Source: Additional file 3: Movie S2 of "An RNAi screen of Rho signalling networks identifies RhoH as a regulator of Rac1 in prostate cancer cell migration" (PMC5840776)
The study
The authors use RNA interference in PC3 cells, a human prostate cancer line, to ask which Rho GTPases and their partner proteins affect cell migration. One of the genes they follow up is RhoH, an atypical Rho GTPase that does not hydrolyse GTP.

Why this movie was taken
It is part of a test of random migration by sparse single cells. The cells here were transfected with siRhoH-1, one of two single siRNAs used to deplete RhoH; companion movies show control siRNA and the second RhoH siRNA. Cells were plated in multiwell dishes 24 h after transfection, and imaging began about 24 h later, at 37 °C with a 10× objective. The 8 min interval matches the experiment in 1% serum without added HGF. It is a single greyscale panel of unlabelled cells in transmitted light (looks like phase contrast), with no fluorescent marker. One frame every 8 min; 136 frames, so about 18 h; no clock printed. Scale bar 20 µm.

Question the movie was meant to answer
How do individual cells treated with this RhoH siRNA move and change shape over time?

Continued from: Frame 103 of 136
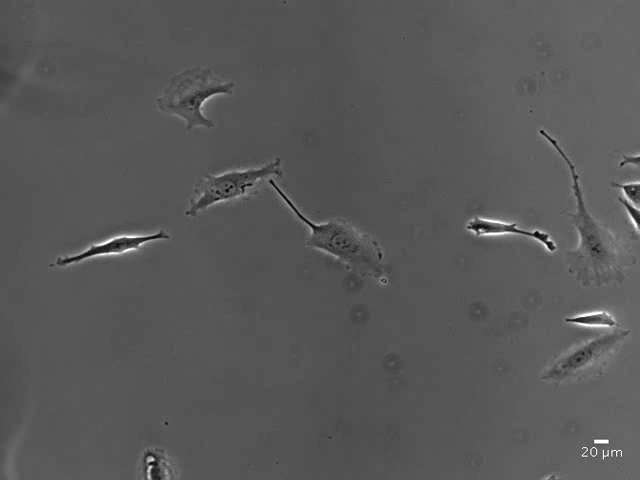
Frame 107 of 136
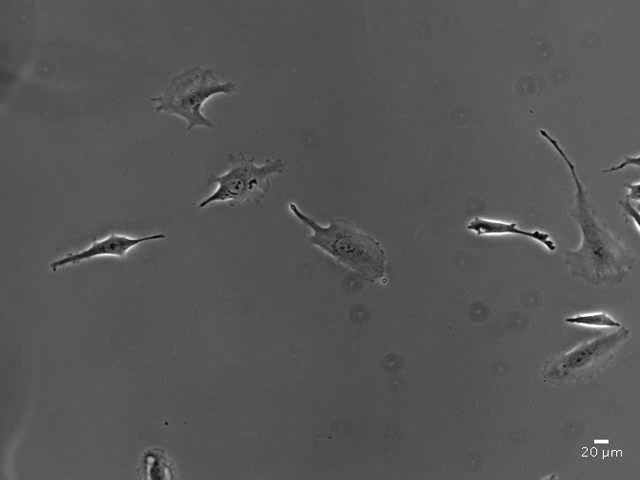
The newcomer releases the last anchored part of its rear, completing the step its front began. Its thin tail holds until the third frame, then recoils about 30 µm within 8 min and shortens another 10 µm or so in the next, becoming a blunt stub. Its nucleus and leading edge hardly move, so the body had travelled before the tail let go. This fits stored myosin tension outlasting the final adhesions. The tail tip already lay about 10 µm short of the partner's arm, so the grip that failed was probably on the substrate; the recoil turns a narrow gap into a clear separation.

The partner begins to narrow before that release, so the recoil did not start its remodelling, although contact was probably already lost. Its far arm withdraws roughly 20 µm, then its sides spread into a spiky fringe, probably renewed actin protrusion without a chosen front.

The left-hand spindle continues its likely reversal: its old front thins to a plain shaft and its body slips back another 10 µm, but its former tail gains no ground. The small cell extends a tip to the crescent cell again. The compact cell stays stalled, and the large cell's upper tip still holds.

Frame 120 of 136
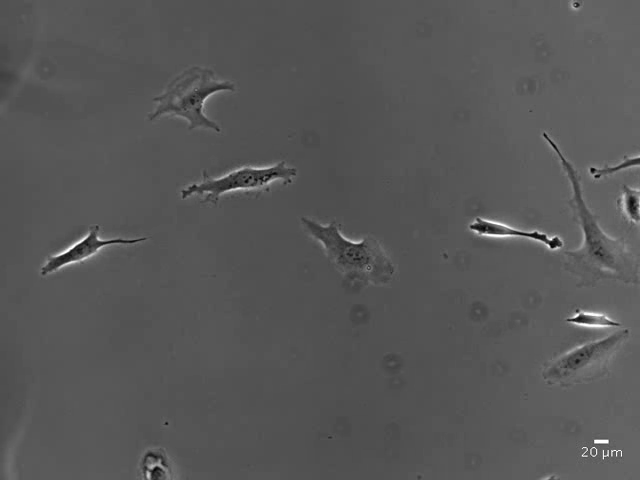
The left-hand spindle now completes the reversal I suspected, but by creeping, without a recoil. Its former tail gains about 15 µm while the old front shortens by roughly 25 µm and thins, and the thick body with its nucleus moves some 40 µm toward the new front. Adhesions at the new rear probably fail gradually under myosin tension. A side point also grows from its shoulder, so a competing protrusion remains.

The partner first contracts into a compact, spiky disc, sends out several arms, then keeps mainly the pair at opposite ends. It becomes a long spindle with knobs at both ends, its nucleus nearly in place: the competing arms have been pruned, but no single front has been chosen. The newcomer stays separate, yet its rear stub broadens as its front gains only about 10 µm, so rear release did not sustain travel.

The compact cell's tip gains slightly and nearly reaches the large cell, whose upper tip has slipped only a few micrometres.

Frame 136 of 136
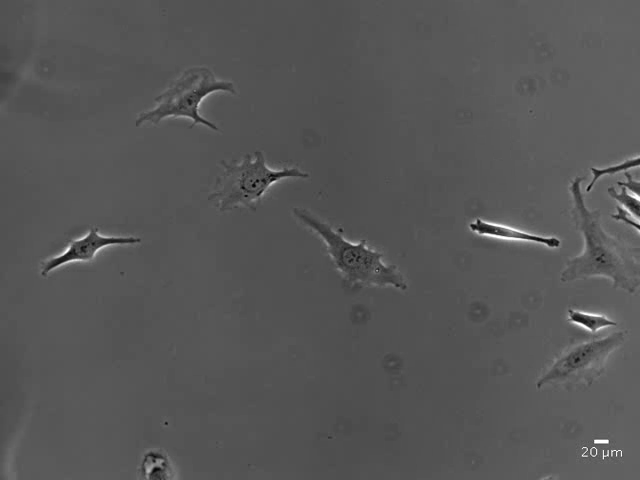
The large right-hand cell finally frees its upper tip, in several slips and not the single recoil I predicted. The tip holds for about 24 min, jumps some 25 µm within the next 8 min, catches again for about 16 min, then gives way by roughly 30 µm more over 24 min before putting out fine points. Adhesions probably failed in groups, with new or surviving ones catching the tip between slips. A forked process from another cell grows toward the shaft but is still separate from it at the first slip, so contact is not the obvious trigger. The shaft widens and the nucleus shifts only about 10 µm, so the release mainly shortens the cell.

The partner becomes polarised and then reverses: its body slides behind a lobed front, its long tail withdraws about 65 µm within 24 min, also in uneven steps, and it then spreads a broad fringe on the side the tail had left. Its nucleus ends nearly where it began.

The newcomer stretches from both ends, and the left-hand spindle's new direction stalls. At the end, as throughout, fronts form and rears release but rarely stay coordinated long enough for sustained travel. Without the control, that cannot be assigned to RhoH loss.

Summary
These PC3 cells crawl by spreading a lamella, gripping with it, pulling the body forward and freeing the rear; here the steps often uncouple. At 8-48 min the long branched cell (the newcomer) commits to one front, and its far end recoils over 100 µm. It then meets a partner, and the two touch, retract and respread repeatedly. From about 10 h the newcomer's body slides steadily away; visible contact ends near 13.5 h and its tail recoils at about 14 h. The left-hand spindle swaps front and rear, with fast releases at about 1.3, 2.4 and 4.8 h and a slow, creeping reversal by about 16 h. The large right-hand cell reverses often until about 9 h, then holds one front while its upper tip stays anchored until 16-17 h. The disc-shaped cell polarises near 7.5 h yet stays put. Between first and last frames, most followed cells shift only about 5-40 µm; the newcomer's nucleus shifts about 70 µm and the large cell's about 130 µm. Rac-driven protrusion and myosin contraction probably drive this cycle, but neither was measured.

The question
Largely answered for these cells. After siRhoH-1, individual cells change shape within 8 min, change between discs, crescents, spindles and branched forms, and mostly travel little over 18 h because direction seldom persists. Frames 1-2 show rapid reshaping; 19, 36, 46 and 107-120 show reversals; 52 and 83 show bodies advancing before rears release; 75-107 show one completed step, with the body moving before the front widened. Fast release in frames 4, 11, 19, 27, 37 and 106 shows that these cells can still detach their rears. In the companion control the cells are smaller and move more: outline centroids shift a median of about 22 µm in 64 min (37 tracks), against about 9 µm here (16 tracks) and 8 µm with siRhoH-2 (18 tracks), and several control cells round and pair up as if dividing. Agreement between two siRNAs suggests RhoH depletion favours spreading over travel. But this is one field each, with tracks broken at contacts, and knockdown is not shown; replicate fields, full tracking of persistence and rescue are needed.

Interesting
1. Rears fail in slips. Most release within 8 min (frames 4, 11, 19, 27, 37, 106), but the newcomer's long process (frames 58-62) and the large cell's tip (frames 123-129) slip 20-30 µm, catch and slip again, and only the left-hand spindle truly creeps (frames 107-120). This could reflect how many adhesions fail together. I am confident of the steps, not the cause, and 8 min sampling hides the true recoil speed. Test with paxillin imaging at seconds per frame, traction force microscopy and myosin inhibition, in control and depleted cells.

2. The small cell rounds and respreads repeatedly for about 7 h without dividing, then stays elongated from about frame 57. Reversible adhesion loss is likeliest: in other interphase cells, partial loss of adhesion triggers actomyosin-driven rounding that resembles mitotic rounding (PMC10165398). This is one cell. Test with an integrin-activity reporter, a viability dye and a cell-cycle marker.

3. Contact reshapes the pair without lasting dispersal: they collapse, polarise apart (frames 7-9), then touch again (frame 11 onward). In HGF-treated PC3 cells, colliding cells repel through EphA, Vav2 and RhoA, and RhoA depletion prolongs contact (PMC4058079), so weak repulsion here could come from RhoH loss, from the absence of HGF, or from chance in one pair. Confidence is low, since isolated cells also reverse. Test by scoring many collisions on narrow adhesive lines with Rac and RhoA biosensors, against control siRNA.

